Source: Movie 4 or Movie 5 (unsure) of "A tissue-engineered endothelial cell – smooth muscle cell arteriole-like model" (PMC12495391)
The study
The authors build a perfusable vessel in a collagen I gel by seeding human brain vascular smooth muscle cells, then human umbilical vein endothelial cells, into a channel about 150 µm wide. They test its structure, barrier function and responses to flow and inflammation.

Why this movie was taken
It belongs to the pulsatile flow tests. Medium is driven through with a sinusoidal profile at 1 Hz, mean wall shear stress 20 dyne/cm². The series covers peak-to-peak amplitudes of 5 to 20 dyne/cm² in uncrosslinked and genipin-crosslinked gels. Movie 4 is uncrosslinked at 20; Movie 5 would probably be crosslinked at 5. Single phase contrast panel, 10× objective, mid-plane, no fluorescence. The vessel runs horizontally with gel above and below. Recorded at 10 frames per second; the clock runs 00:00 to 00:10 (10 s). The green and blue grid is an overlay; its small scale label appears to read 100 µm per box.

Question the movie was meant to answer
Does the vessel's inner diameter change during pulsatile flow, and if so by how much and with what timing?

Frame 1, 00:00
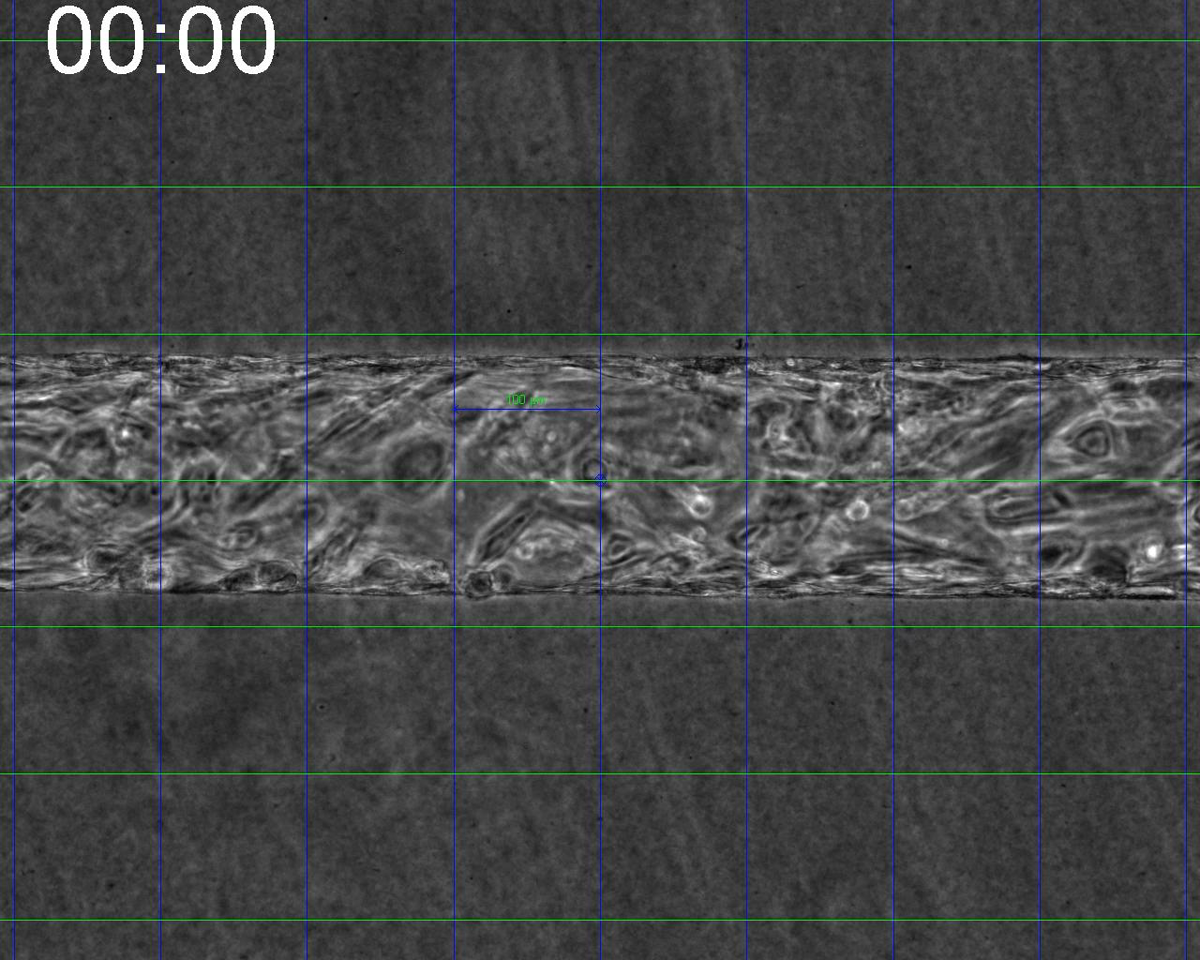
This engineered arteriole is a living tube: human umbilical vein endothelial cells line the lumen, human brain vascular smooth muscle cells were seeded beneath them, and collagen I gel bears much of the load. In arterioles generally, endothelium senses shear and signals to smooth muscle, which sets diameter through actomyosin tone over seconds to minutes. Pulsatile flow at 1 Hz asks something faster. Each rise in flow should also raise luminal pressure, so the wall should stretch and recoil passively, by an amount limited by gel stiffness; genipin crosslinking would reduce it. Active contraction is probably too slow to follow each beat.

At the start, the vessel is intact and open. Cells cover its visible length, and the cell–gel boundaries lie about 165 µm apart by the grid, close to the 150 µm channel; the lumen is narrower by the thickness of both cell layers. Along the edges, the wall is seen side-on as thin, flattened layers, while spread and elongated cells, many oblique to the axis, cover the faces between. Phase contrast alone cannot separate the two cell types. A few rounded cells, perhaps loosely attached or dying, sit by the wall, but the surrounding gel looks free of invading cells. One frame cannot reveal the phase of the pulse, so this width is only a reference.

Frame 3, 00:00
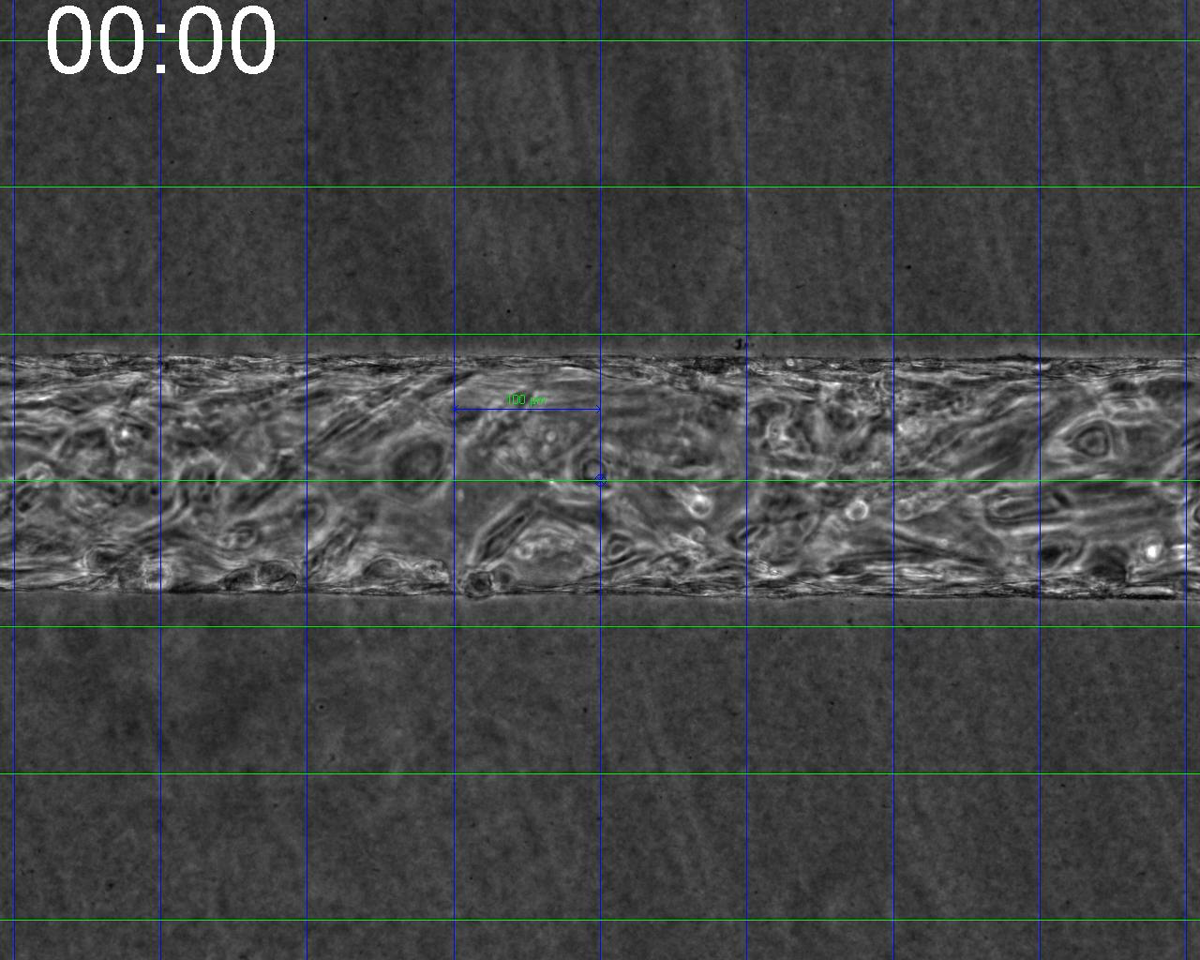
The vessel narrows very slightly. Over this 0.2 s, a fifth of a 1 Hz beat, the two walls draw together by about 0.2 µm, roughly 0.1% of vessel width. This is too small to see by eye, but it is shared along both walls, which move in opposite directions. The likely reason is passive recoil: luminal pressure falls and the elastic collagen pulls the wall back in. Smooth muscle would probably need longer to shorten. One short stretch of a cycle cannot show whether this repeats.

Cells and gel also shift together along the vessel by about 0.3 µm, so part of the motion belongs to the whole preparation and not to the wall alone. The rounded cells stay beside the same neighbours. At the stated mean shear, medium in a channel this size should move at tens of millimetres per second and carry a loose cell out of view within a frame or so. If flow is running, as the protocol implies, these cells are therefore anchored to the wall, though perhaps weakly.

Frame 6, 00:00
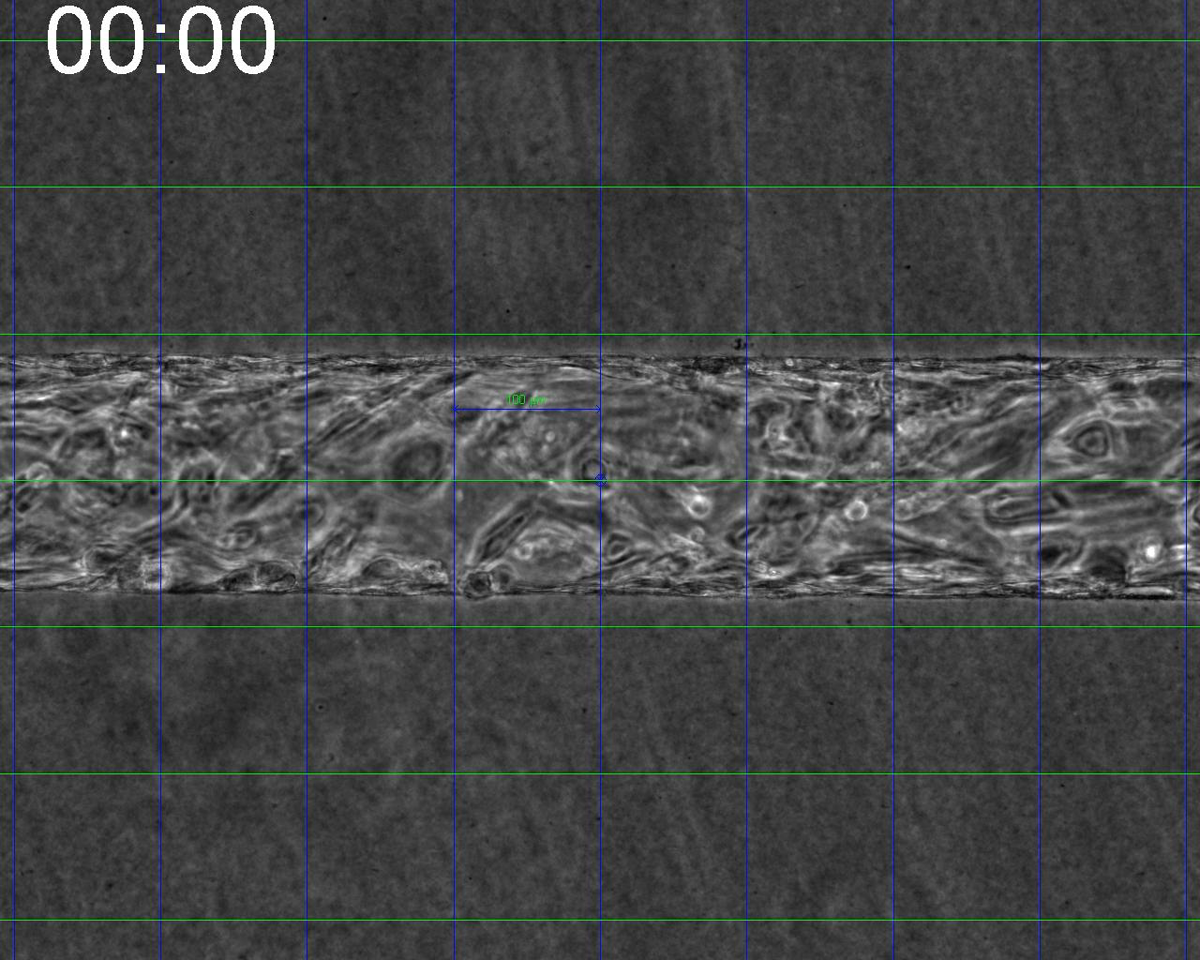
The vessel reaches its narrowest point and begins to widen again. The walls come closest about 0.3 s into the recording, then move apart, so that over this interval the vessel gains about 0.3 µm, or 0.2% of its width. Narrowing followed by widening within half a second, with the walls moving in opposite directions, is what passive recoil and stretch under a 1 Hz pressure pulse would give. It also shows that the wall is being loaded, which makes absent flow unlikely. Cells and gel together slide along the axis by about half a micrometre, while spread and rounded cells keep their neighbours.

Such small strain would be plausible if the pressure swing is modest. In a 150 µm tube, a 20 dyne/cm² shear swing needs only about 50 Pa of extra pressure drop per millimetre, and 5 dyne/cm² a quarter of that; local pressure also depends on downstream resistance. The collagen probably resists this load passively, but stiff gel and weak pulse remain indistinguishable here.

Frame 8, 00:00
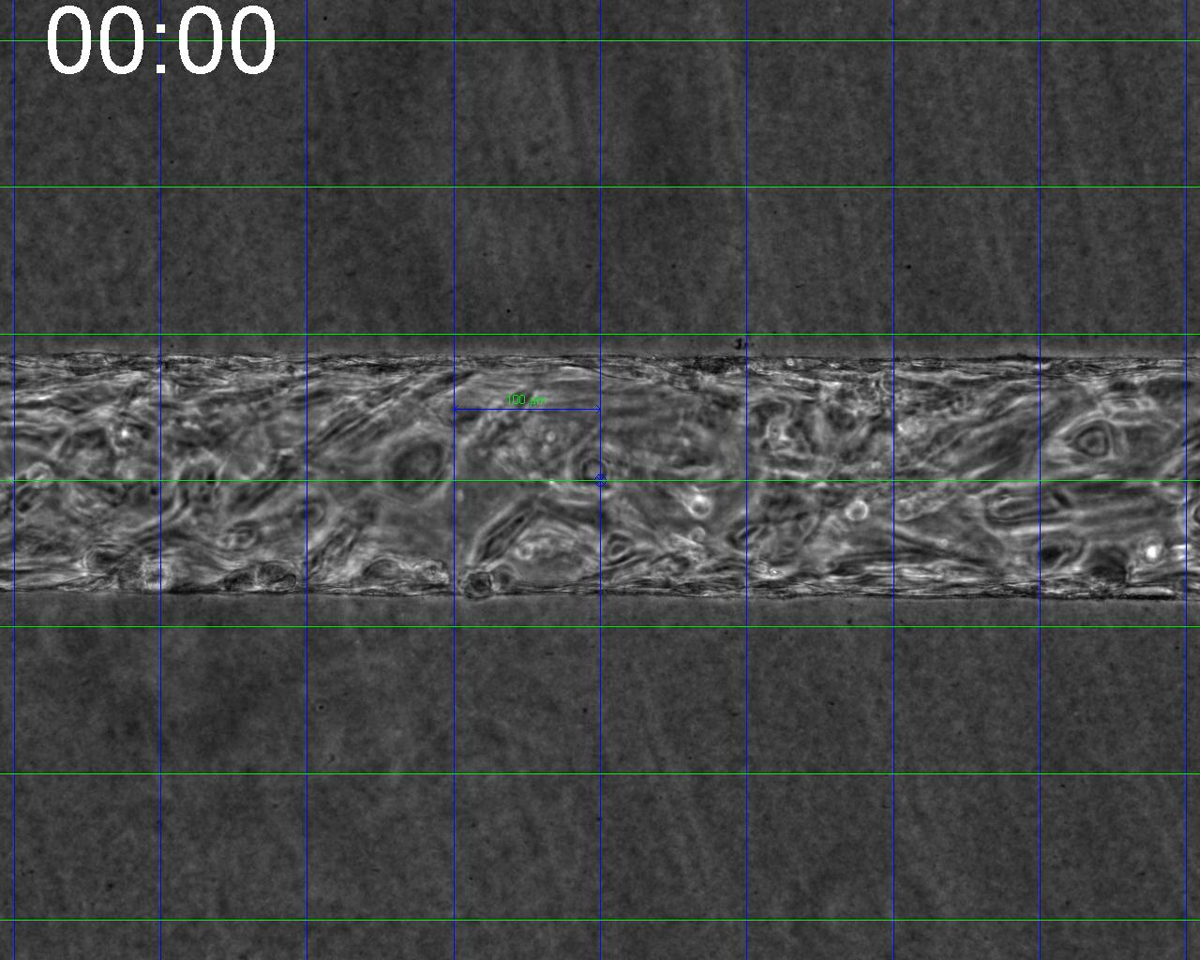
The vessel widens to its maximum. Over this fifth of a second the walls separate by another 0.3 µm or so, completing a stretch of about 0.7 µm in 0.4 s from the narrowest point. That is some 0.4% of vessel width, an amount hidden from the eye because each wall moves by only about a third of a micrometre. The inner-lying part of the side-on cell layer moves about as far as the outer, so the lumen is probably widening by a similar amount.

Cells also shift along the axis by about 0.4 µm, and the gel goes most of the way with them. Simple drag on the lining is therefore not the main cause: a shear of 20 dyne/cm² is only 2 Pa, whereas adherent cells typically have stiffnesses of hundreds of pascals or more, so drag alone should deform them by well under a micrometre. The whole preparation may be tugged lengthwise by the pulse. Endothelial cells can sense such shear without visibly moving against their neighbours.

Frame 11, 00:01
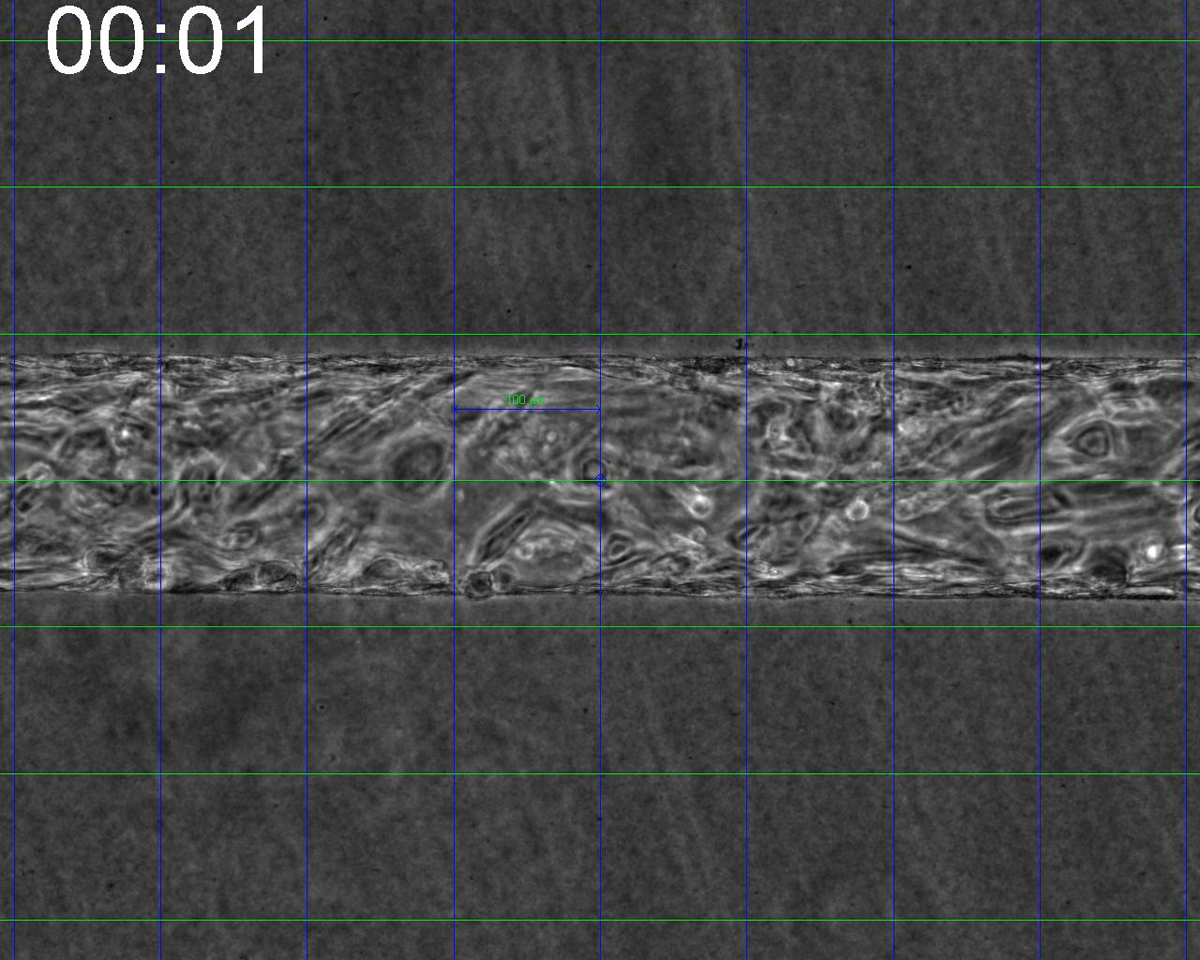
The vessel recoils from its widest point and completes its first beat. The walls draw together by nearly 0.4 µm over 0.3 s, and width, still falling, returns close to that at the start of the recording. One full cycle has now been seen: narrowing, widening to a peak about 0.7 s into the recording, and recoil, with a total swing of about 0.7 µm. A swing this close to the nominal 1 Hz period fits passive stretch by the pulse, with collagen storing and returning the load. Independent contraction of smooth muscle is a less likely cause.

The inner diameter should change by about as much as the outer, or slightly more. If the cell layers conserve volume, they thin as the tube widens, so the inner diameter would gain perhaps a fifth more, still under 1 µm. Any net change over the beat is no larger than about 0.1 µm, though one second is too short to judge smooth muscle tone. The spread and rounded cells stay beside the same neighbours.

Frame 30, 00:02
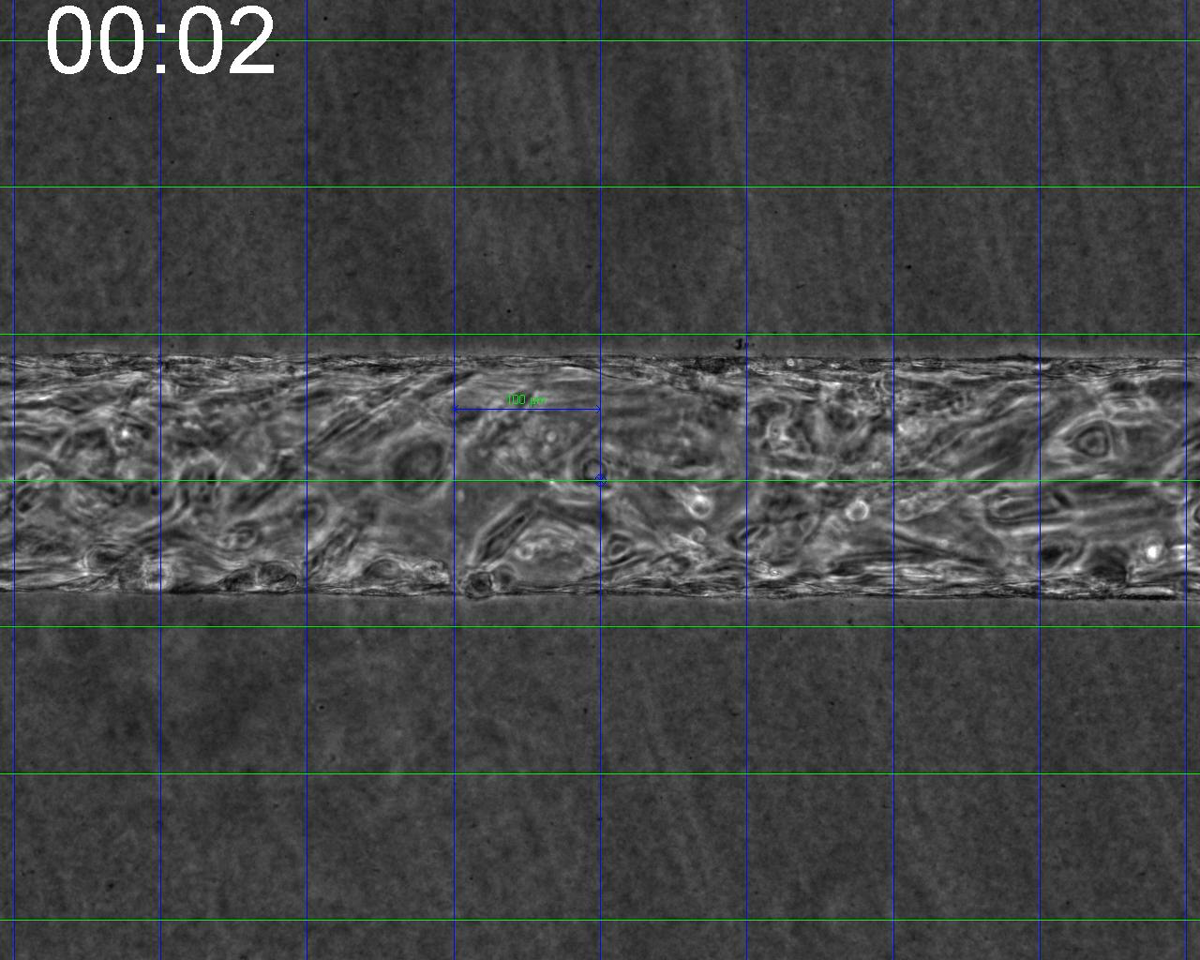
The vessel keeps pulsing through nearly two more beats. It is widest about 1.7 and 2.7 s into the recording, one second apart, and swings by about 0.7 µm each time, so the stretch is repeatable and follows the nominal pulse rate. Opposite walls move apart and together, while wall, cells and gel also shuttle along the axis by a similar distance. Because the walls oppose each other, this is distension and not only shaking of the preparation.

The new information is about accumulation. Collagen gels are generally viscoelastic and porous: under repeated load, fibres can slip and fluid can be squeezed out, leaving the channel slightly wider after each beat. The mean width changes by less than about 0.1 µm from beat to beat here, so nearly all of each stretch is recovered within its own cycle, although slow creep would need longer to appear. The spread and rounded cells also keep their places without visible detachment or retraction. Smooth muscle tone shows no net effect on width yet.

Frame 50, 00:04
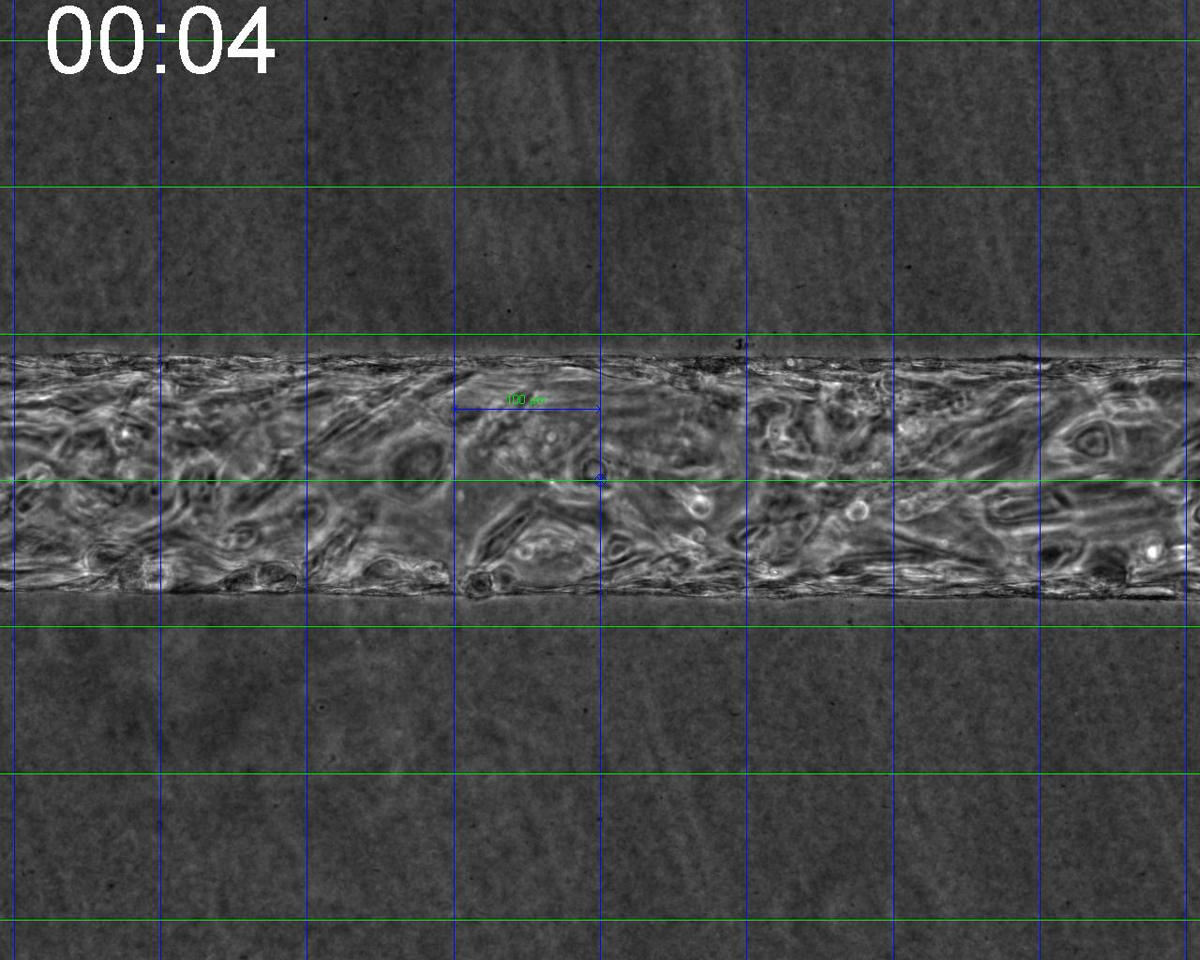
The vessel pulses through two more beats with the same swing, about 0.7 µm, widest 3.7 and 4.7 s into the recording, and its mean width stays within about 0.1 µm. The stretch therefore looks elastic over these beats. In native arterioles, pressure- and flow-driven tone changes usually take seconds to minutes, so a steady mean does not show that smooth muscle is unresponsive.

The size of the swing constrains the gel. For a tube in a thick elastic gel, widening is roughly 1.5 times pressure divided by stiffness, so 0.4% means a modulus about 370 times the pressure swing: near 4 kPa for a 10 Pa swing, or 19 kPa for 50 Pa. In other work, dense collagen measured about 0.8 kPa plain and 3.3 kPa after genipin crosslinking [PMC6764995]. This tentatively favours a crosslinked gel with a weak pulse, but local pressure is unknown.

One cell is not fully settled. A domed cell on one wall slowly shifts and alters its outline on top of the pulsing, while the wall beneath keeps its place. It may be rounding, protruding or loosening.

